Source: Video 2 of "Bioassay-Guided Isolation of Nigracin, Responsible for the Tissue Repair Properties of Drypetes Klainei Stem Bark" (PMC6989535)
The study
The bark is used by Baka people in Cameroon on wounds and burns. The authors split a bark extract into fractions, test each on cultured mouse fibroblasts for viability, growth and scratch closure, and isolate single compounds. One of these is nigracin, a phenolic glycoside.

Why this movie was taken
It is the treated half of a pair; Supplementary Video 1 is the untreated control in basal medium. NIH 3T3 mouse embryonic fibroblasts were grown to 90-95% confluence, the cell layer was scratched, and 6 µg/ml nigracin was added. Live cells were filmed in transmitted light (bright field in the methods; a related figure legend says phase contrast), with no fluorescent marker, in a single panel. One frame was taken every 5 min for 24 h. The file has 578 frames. No clock or scale bar is visible in the first and last frames.

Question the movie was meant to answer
How do the fibroblasts and the scratched gap behave over 24 h in the presence of nigracin?

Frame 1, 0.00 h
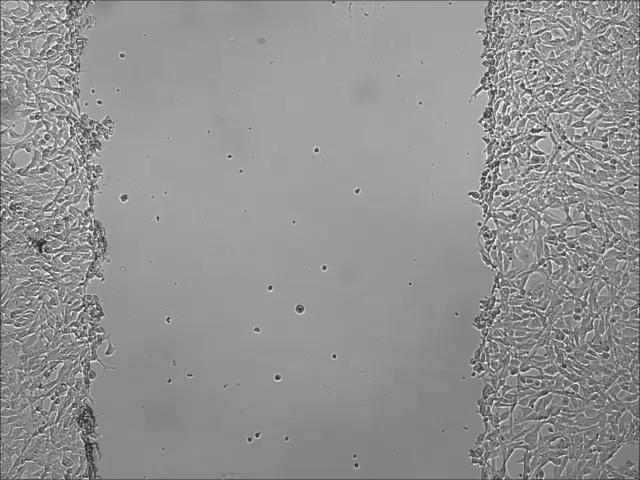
NIH 3T3 fibroblasts form a single, nearly confluent layer on each side of a cell-free strip, and they have just lost their neighbours along two long fronts. These mesenchymal cells crawl by pushing out Rac- and Arp2/3-driven actin lamellipodia, gripping the substrate through integrin adhesions and pulling up the rear by myosin contraction. In a crowded layer, contact inhibition restrains this. From other scratch assays, a free edge releases that restraint, and damaged cells add calcium and ATP signals, so border cells polarise into the gap within hours. Unlike epithelia, fibroblasts are weakly joined and tend to enter as a loose stream. Division can also supply cells. The experiment asks how this response runs with nigracin present; any effect of the compound must be judged against the untreated control.

At this moment migration has barely begun. The gap spans over half the field and holds only scattered rounded cells and fragments, probably dislodged by the scratch. Border cells are rounded and piled into clumps, as expected where the layer was torn and pushed back, while cells behind them remain spread and spindle-shaped, with small openings between them. A few border cells already extend thin processes into the gap, either early protrusions or remnants of stretched attachments.

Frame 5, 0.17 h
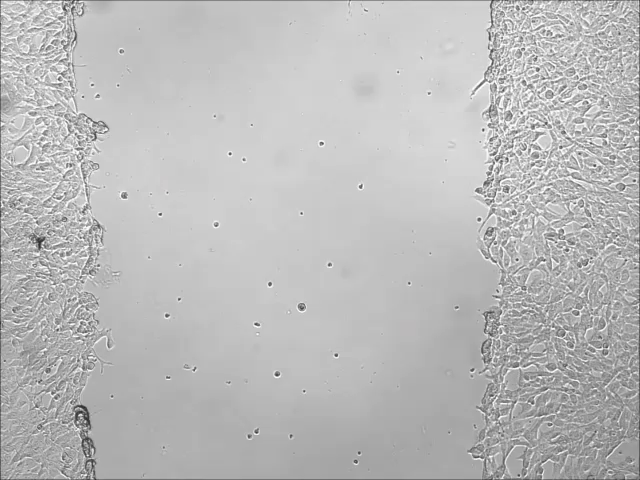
The torn borders are contracting and tidying themselves rather than advancing. Over these ten minutes, the loose, grape-like clumps on both fronts draw together into smoother, compact masses. Several stretches of border pull slightly back toward the layer, so the gap is marginally wider there. The speed fits actomyosin contraction: cutting the sheet removes the pull of former neighbours, and border cells with broken adhesions shorten and round up. Cadherin contacts probably help loose cells cohere. Some dead cells may simply have settled or washed off. Focus and illumination also shift, so the flatter look of the cells behind is not good evidence of spreading.

The thin processes persist with little forward growth, and one stands out more clearly as its surroundings pull back. This favours stretched attachments over new lamellipodia, though it does not settle the matter. Many of the larger round bodies in the gap move only as the whole field does, so they have probably settled on the dish, but none spreads; some smaller ones drift independently and are loose. Nothing here can yet be credited to nigracin.

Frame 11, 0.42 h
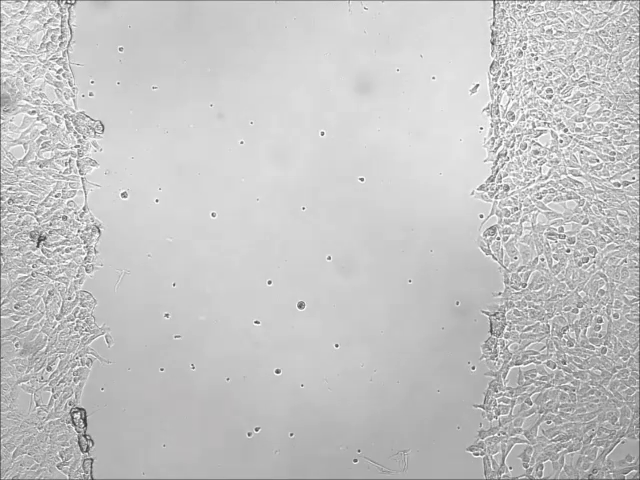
The border cells are still resolving mechanical strain from the scratch, and the gap has not measurably narrowed. On one front, the prominent process stays attached and nearly unchanged until 0.33 h. Within the next five minutes it loses its link to the layer, leaving a small compact body where its tip had been. A sudden release after a long hold means that one end was anchored in the gap while tension built, probably from myosin. It could be a tether recoiling toward its anchor or a small cell freeing its rear; the frayed, flat tip seen before release hints at a cell with a broad protrusion there.

Elsewhere, some clumps loosen: a few border cells on the same front now look flatter and more pointed toward the gap, perhaps re-forming integrin adhesions and beginning actin-driven spreading. On the opposite front, the large upper clump keeps compacting. Border cells thus seem to be recovering unevenly, before sustained migration and with no nigracin effect separable yet.

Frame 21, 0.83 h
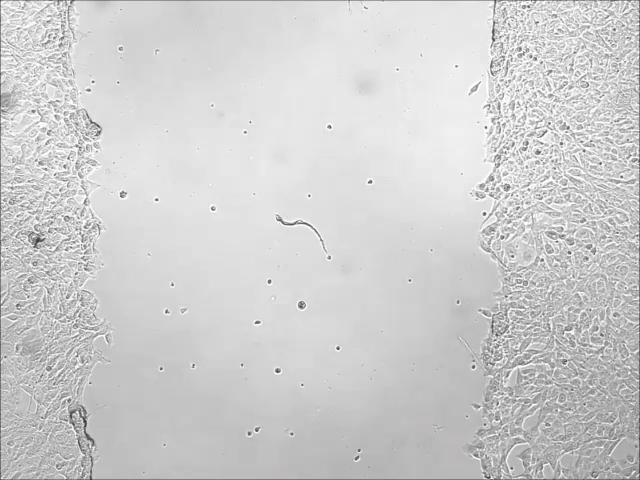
The fibroblasts are moving from recoil toward re-spreading, still without measurable gap closure. Beside one front, the small body left when the prominent process broke free lengthens from a ragged lump into a pointed spindle within about ten minutes and then keeps that form, staying almost in place. That is what a living fibroblast does as it re-forms integrin adhesions and extends actin at both ends, so the release was more likely a small cell freeing its rear than a recoiling tether.

On the opposite front, the upper clump shrinks and flattens and small pointed projections appear along the border, probably early protrusions. A few rows behind the first front, two very broad, pale cells lie side by side and their nuclei come into view, so pale patches in the layer are not all holes. The true holes between cells nearby do not clearly enlarge.

The long strand now in the gap drifted in too fast to be crawling and is probably torn layer material. Most rounded bodies remain unspread. No nigracin effect is separable yet.

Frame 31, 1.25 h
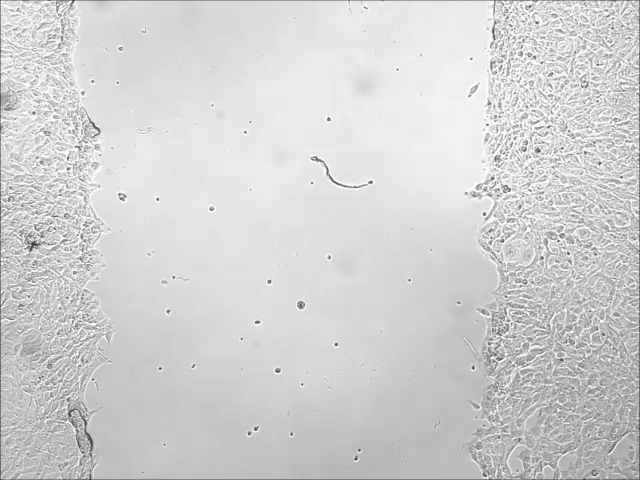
Border fibroblasts are now beginning to polarise into the gap, one cell at a time, while the fronts as a whole barely move. On the front with the flattening upper clump, the clump thins further to a narrow ridge, and the border below carries sharper, pointed projections. Near the lower clump, which remains thick, a tapered process becomes distinct. On the opposite front, a small cluster reaches slightly farther into the gap and individual spindle cells point outward. This uneven start is probably Rac-driven actin protrusion where cells have regained integrin grip; myosin has yet to pull cell bodies and rears after it.

The detached spindle cell keeps its elongated form without travelling far, so it appears adherent but not persistently migrating. The holes in the layer behind that front shrink, some nearly closing, so cells there are re-spreading over space they had left bare. The floating strand drifts, turns and bends passively, and most round bodies remain unspread. Nigracin's contribution cannot yet be judged.

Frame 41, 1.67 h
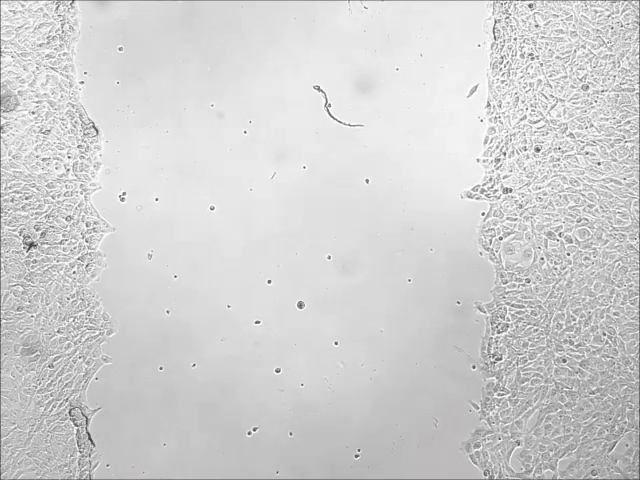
The border fibroblasts are passing from scattered probing to organised protrusion, with the first slight advance along parts of both fronts. The small cluster that reached farthest from the front beside the detached spindle cell was a loose bunch of rounded bodies. Over 25 minutes its cells flatten and merge into a broad wedge whose point edges farther into the gap. Probably these cells are regaining integrin adhesions, spreading through Arp2/3-driven actin assembly and staying loosely joined by cadherins. Just below, a concave stretch of the same front fills in slightly as its edge cells spread.

On the opposite front, the most prominent projection lengthens and broadens at its base, as expected if the cell body is following its protrusion. The upper clump keeps thinning and the lower one now narrows too, so retracted cells are probably re-spreading there as well.

The detached spindle cell still hardly travels. The gap remains almost fully open, and nigracin's contribution still needs the control.

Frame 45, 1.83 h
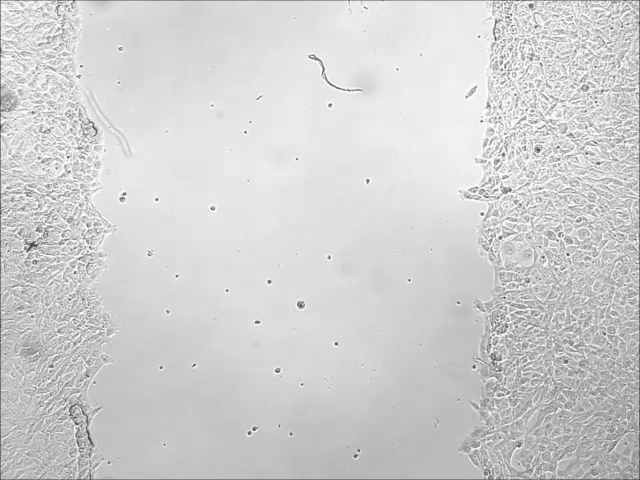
The border fibroblasts are still probing more than travelling. Over these ten minutes both fronts hold almost the same position, while individual edges change shape. Just above the multicellular wedge, a small projection broadens into a blunt, square-ended protrusion. That shape suits branched actin spreading a lamellipodium sideways, probably over new integrin adhesions, better than a passively stretched tether. The wedge's tip barely moves. Near the lower end of the same front, the cell cluster becomes slightly more pointed toward the gap.

The detached spindle cell shortens a little and blunts at its end facing the gap, with almost no travel. It is probably extending and retracting from anchored adhesions without settling on a leading end.

So little advance is expected: in other studies fibroblasts commonly crawl tens of micrometres per hour, so ten minutes covers less than a cell length. The blurred strand newly beside the opposite front is floating material, not a cell process. Nothing separates nigracin's effect yet.

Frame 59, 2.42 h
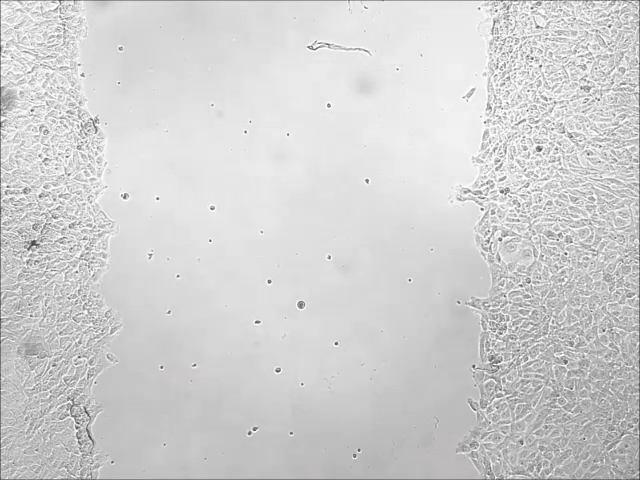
The border fibroblasts are now converting pointed probes into broad leading edges, and stretches of both fronts begin to advance together. The clearest case is the multicellular wedge. From about 2.0 h its narrow tip opens into a fan with an irregular rim, then pushes steadily farther into the gap while the cells behind stretch into a neck. This fits a lead cell whose Rac- and Arp2/3-driven branched actin now outpaces retraction, with followers probably held by adhesion or traction. Just below it, the border bulges outward, so spreading is no longer confined to that cell.

Farther down the same front, another projection extends, while several sharp points on both fronts become blunter and rounder, probably as lamellipodia widen. The opposite front also edges forward.

The detached spindle cell develops a forked end away from the layer, suggesting renewed protrusion, but barely travels. The gap has narrowed only slightly, and no nigracin effect can be separated without the control.

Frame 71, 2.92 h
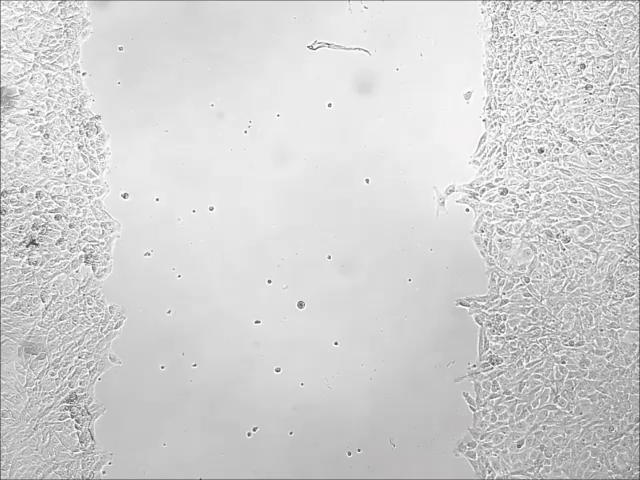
The fibroblasts at the wedge are changing from a cohesive group into a loose file, with the lead cell moving out faster than its followers. From about 2.67 h the neck behind it thins and arches. By 2.92 h the leader is a distinct, stretched cell, joined to a second cell only by a slender bridge. Its protrusions and new adhesions probably outpull weak cadherin contacts and rear grip, fitting a mesenchymal stream. The leader now extends processes both ways along the front, so it may be choosing a new direction rather than heading straight across.

Lower on the same front another projection lengthens. On the opposite front the compact lower clump loses its sharp outline and partly disperses, probably as its cells re-spread, though focus also changes there. The detached spindle cell loses its fork and becomes compact without travelling, so that protrusion was not sustained.

The gap remains nearly as wide, and nigracin's contribution is still inseparable without the control.

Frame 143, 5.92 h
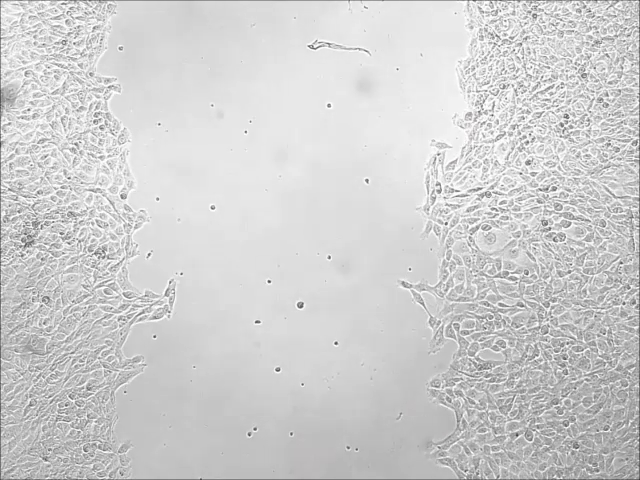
The fibroblasts have shifted from scattered pioneers to layer-wide migration, narrowing the gap by about a sixth since 2.92 h. Rows behind the wedge elongate and align toward the gap, so the advance is not just edge cells stretching. Probably each departing cell frees space and pulls on its neighbours, drawing followers along. The two very large, flat cells there are now clearly separate, each with one big nucleus, possibly polyploid. They shift the same way but only about a third as far as the border. Beside one of them a cell has rounded up by 5.83 h with a dark bar across its middle, probably chromosomes lined up in mitosis, so division is starting to accompany migration.

The wedge's leaders did turn along the front. One stream reached down to the border below, and cells then filled the enclosed bay, so sideways migration helped even the front. The advancing border appears to have absorbed the detached spindle cell.

On the opposite front, a multicellular stream now leads, its tip cell also turning sideways, while the remaining clumps have largely dispersed. Nigracin's contribution still needs the control.

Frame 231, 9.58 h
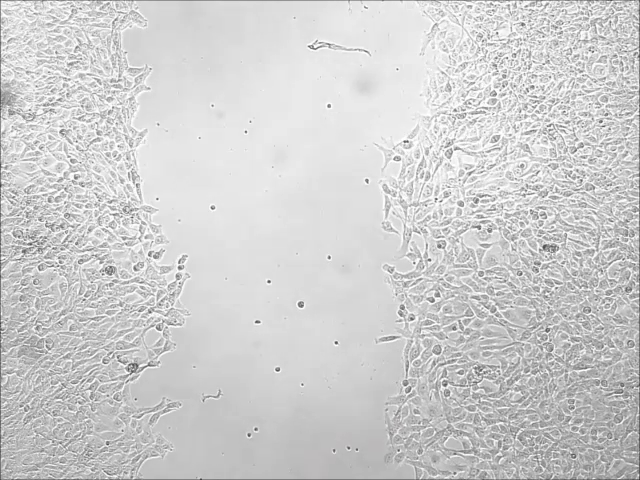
The fibroblasts are now invading steadily along both fronts, and the gap has narrowed by roughly another fifth since 5.92 h. The former leading tips gained little, while the border beside them moved forward one to two cell lengths and filled most of the bays. Turning leaders and followers entering free space probably evened out the fronts.

The wedge's front has become an open mesh of stretched cells, and one spindle cell lies nearly detached ahead of it. An opening also forms and persists several rows behind, probably because cells there leave faster than others replace them. The two large flat cells move a fifth to a half as far as this border while smaller neighbours pass them.

Cell division is now plainly adding cells here. The barred cell beside a flat cell becomes a pair by 6.00 h. At the border, one rounded cell becomes a pair between 7.33 and 7.67 h and another by 8.54 h, as expected for mitosis. Not all survive: the 6.00 h pair darkens and breaks into fragments from about 7.1 h, probably dying. Nigracin's share still requires the control.

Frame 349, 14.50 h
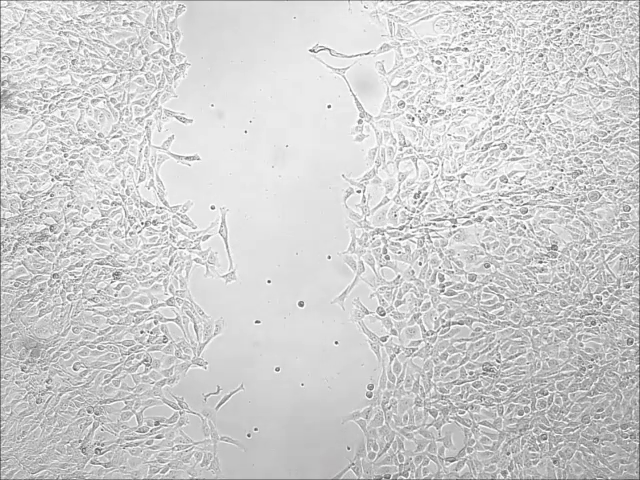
The fibroblasts keep invading from both sides, narrowing the gap by a little over a third since 9.58 h, as a loose network whose leaders can break away. On the front opposite the wedge, a leader reaches out by 13.25 h and then swings round to lie along the front. By 14.50 h it is very stretched and tied to the layer only by a thin fibre, while its far end rests on a second, star-shaped cell that trails its own tail to the border. Their grip on the dish is probably beating their cell contacts.

On the wedge's front, a very long, thin cell widens and forks at its tip, then nears or touches the torn strand. The strand settled in place by about 2 h and has lain there since, but its near end now meets border cells and it has bent, so it is only loosely held.

Behind this front, cells align into a dense, gapward stream, while an opening still present at 13.88 h shrinks, so rear cells can resupply. Some cells round up and a few break into dark fragments, suggesting death alongside continuing division. Nigracin's share remains unresolved without the control.

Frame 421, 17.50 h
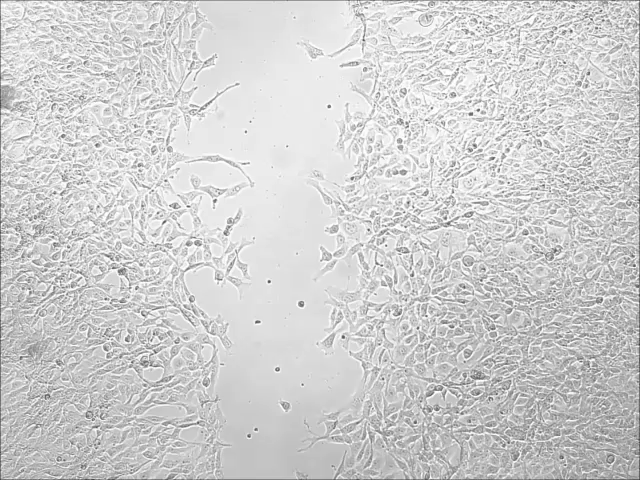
The fibroblasts are still closing the gap from both sides, by roughly another quarter, while cell division keeps adding cells. Just behind the front with the dense gapward stream, two cells stand rounded at 17.08 h, each becomes an adjoining pair by 17.29 h, and both pairs persist. That speed and outcome fit mitosis far better than death, though dark fragments elsewhere may still be dying cells.

The very long, thin process on this front now shows two overlapping cell bodies. They free their rear from the border by about 16.6 h and gather near the leading end by 17.4 h, probably by myosin contraction as rear adhesions release. The torn strand is drawn back to the border by about 15.7 h, so it gave no lasting foothold.

Opposite, the stretched leader lets go of its star-shaped partner at about 14.75 h and shortens within five minutes, showing how much tension it carried; both cells then lie free. Neighbours reach the partner by 15.7 h and the leader by about 16.3 h, while a lower spindle cell breaks away by 16.25 h and becomes compact mid-gap. Separating division from migration, or nigracin's effect on either, requires the control.

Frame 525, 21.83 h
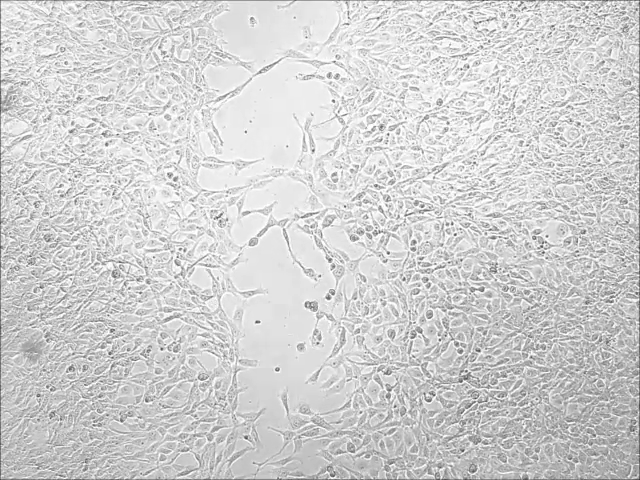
The two fronts are now joining, and migration is turning from crossing the gap to filling enclosed pockets. The cell-free area has fallen by about half since 17.50 h, while chains of stretched fibroblasts from the front opposite the wedge meet cells on the wedge's front. The middle chains connect around 20.6-21.0 h, and a higher one by about 21.2 h. All three links last to this frame without obvious recoil. In other mesenchymal cells, contact can collapse protrusions; here cadherin contacts and substrate adhesions may be holding the bridges.

Below, a free star-shaped cell narrows after 21.0 h and meets a process from one bridge by 21.42 h, so separation from the layer can be temporary. Near this bridge, a round cell is followed by several adjoining bodies, probably including division. Another dark, lumpy cell detaches into the gap; it may be dying, or have lost its grip while rounded. Closure remains incomplete, and nigracin's share still requires the control.

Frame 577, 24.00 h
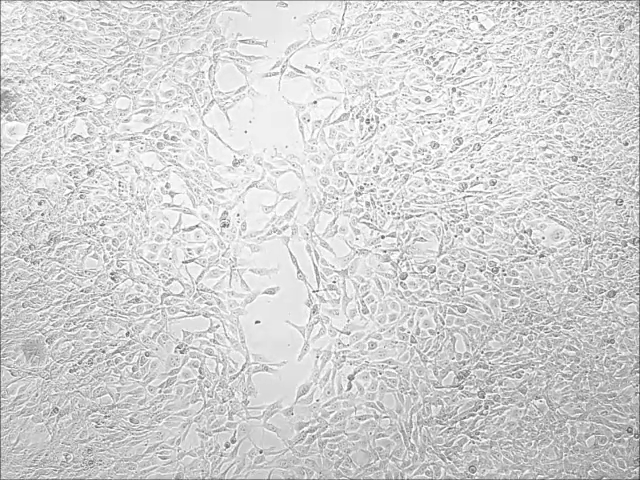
The fibroblasts are turning their first bridges into tissue, and the cell-free area falls by roughly another half. Cells crowd onto the middle crossings, making a band broken only by small pockets, and the lowest stretch also fills in. Early links remain fragile: the lower middle one parts by about 22.5 h and is connected again by 22.9 h, while the highest opens into separate cells. Contact alone therefore does not secure a bridge; lasting closure probably needs more cells and substrate adhesions to share the load.

On the wedge's front, round bodies give way to spread cells, probably recovering adhesion after division. The lumpy cell rejoins this border by 22.54 h, lengthens against it and is no longer distinct at 24.00 h, so it may have survived.

At 24 h, separate openings remain, together well under a tenth of the starting gap. Fibroblasts can therefore migrate, divide and largely close the gap with nigracin present; whether it speeds them requires the control.

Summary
NIH 3T3 fibroblasts close the scratch mainly by crawling as a loose mesenchymal stream, in which leaders grip and pull, followers fill the space behind, and division adds cells. From 0 to 0.4 h, torn borders compacted, probably under actomyosin tension. By 0.8-1.7 h, border cells re-spread, holes behind one border shrank, and cells sent out probes, probably driven by Rac and Arp2/3. By 2.4-2.9 h, probes became broad leading edges and the wedge's leader drew away from its followers. By 5.9 h, rows behind the edge were also advancing, and by 14.5 h the gap was about two fifths of its starting area. Division was visible from about 6 h (a rounded cell with a dark bar at 5.92 h is a pair at 6.00 h) and continued at 17.1-17.3 h; some rounded cells instead broke into fragments. Bridges joined the fronts from about 20.6 h; some broke before the middle crossings thickened into a band with pockets.

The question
With nigracin present, fibroblasts stay motile, invade from both sides and nearly close the gap in 24 h, leaving about 6-8% of the original open area as separate pockets. The movie answers clearly how the cells and gap behave: compare 0.00, 2.42, 14.50 and 24.00 h. Advance is slight for the first 2.4 h, then sustained, with division alongside.

What nigracin adds is not settled, even beside the untreated movie. The untreated gap is still open at 24 h, with about a fifth of its area left and no bridges. But it also began wider: the treated gap started at about four fifths of its width. If both were filmed at one magnification, the two gaps lost nearly the same width in 24 h (55% of the field treated, 57% untreated), at similar speeds from 3 h on. The greater percentage closure with nigracin could therefore come largely from the narrower scratch. In other scratch assays, wider scratches took 36 h to close against 24 h for narrower ones (PMC10514857). Treated cells did not start sooner either: their borders recoiled slightly and lagged over the first 3 h. These are single fields, so replicates with matched scratches are needed. There is no widespread cell loss at this dose.

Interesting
First, bridges part and rejoin (21.8-22.9 h), and leaders come free (14.75 h). Lasting closure may depend on cell supply more than on first contact. I am confident of the breakage, less so of the cause. N-cadherin knockdown and traction-force imaging would test it.

Second, the layer is looser where it covers the former gap than where cells were packed at the start. At 24.00 h many pockets lie inside the former gap, but only a few small openings lie behind the original border opposite the wedge, and no clear ones behind the wedge's. Several pale patches there are large flat cells with nuclei. Migration may thin the advancing sheet faster than division refills it; cell death or local contraction could also contribute. Tracking labelled nuclei with and without mitomycin C, plus a death dye, would separate these.

Third, two very large, flat cells lie side by side near the wedge's border, each with one big nucleus (clear at 1.25 and 5.92 h). Between 5.92 and 9.58 h they moved at most half as far as the border while smaller neighbours passed them. They could be polyploid or senescent and act as obstacles. Their size is clear, their identity a guess. DNA-content staining, senescence-associated β-galactosidase and tracking of similar cells would test it.

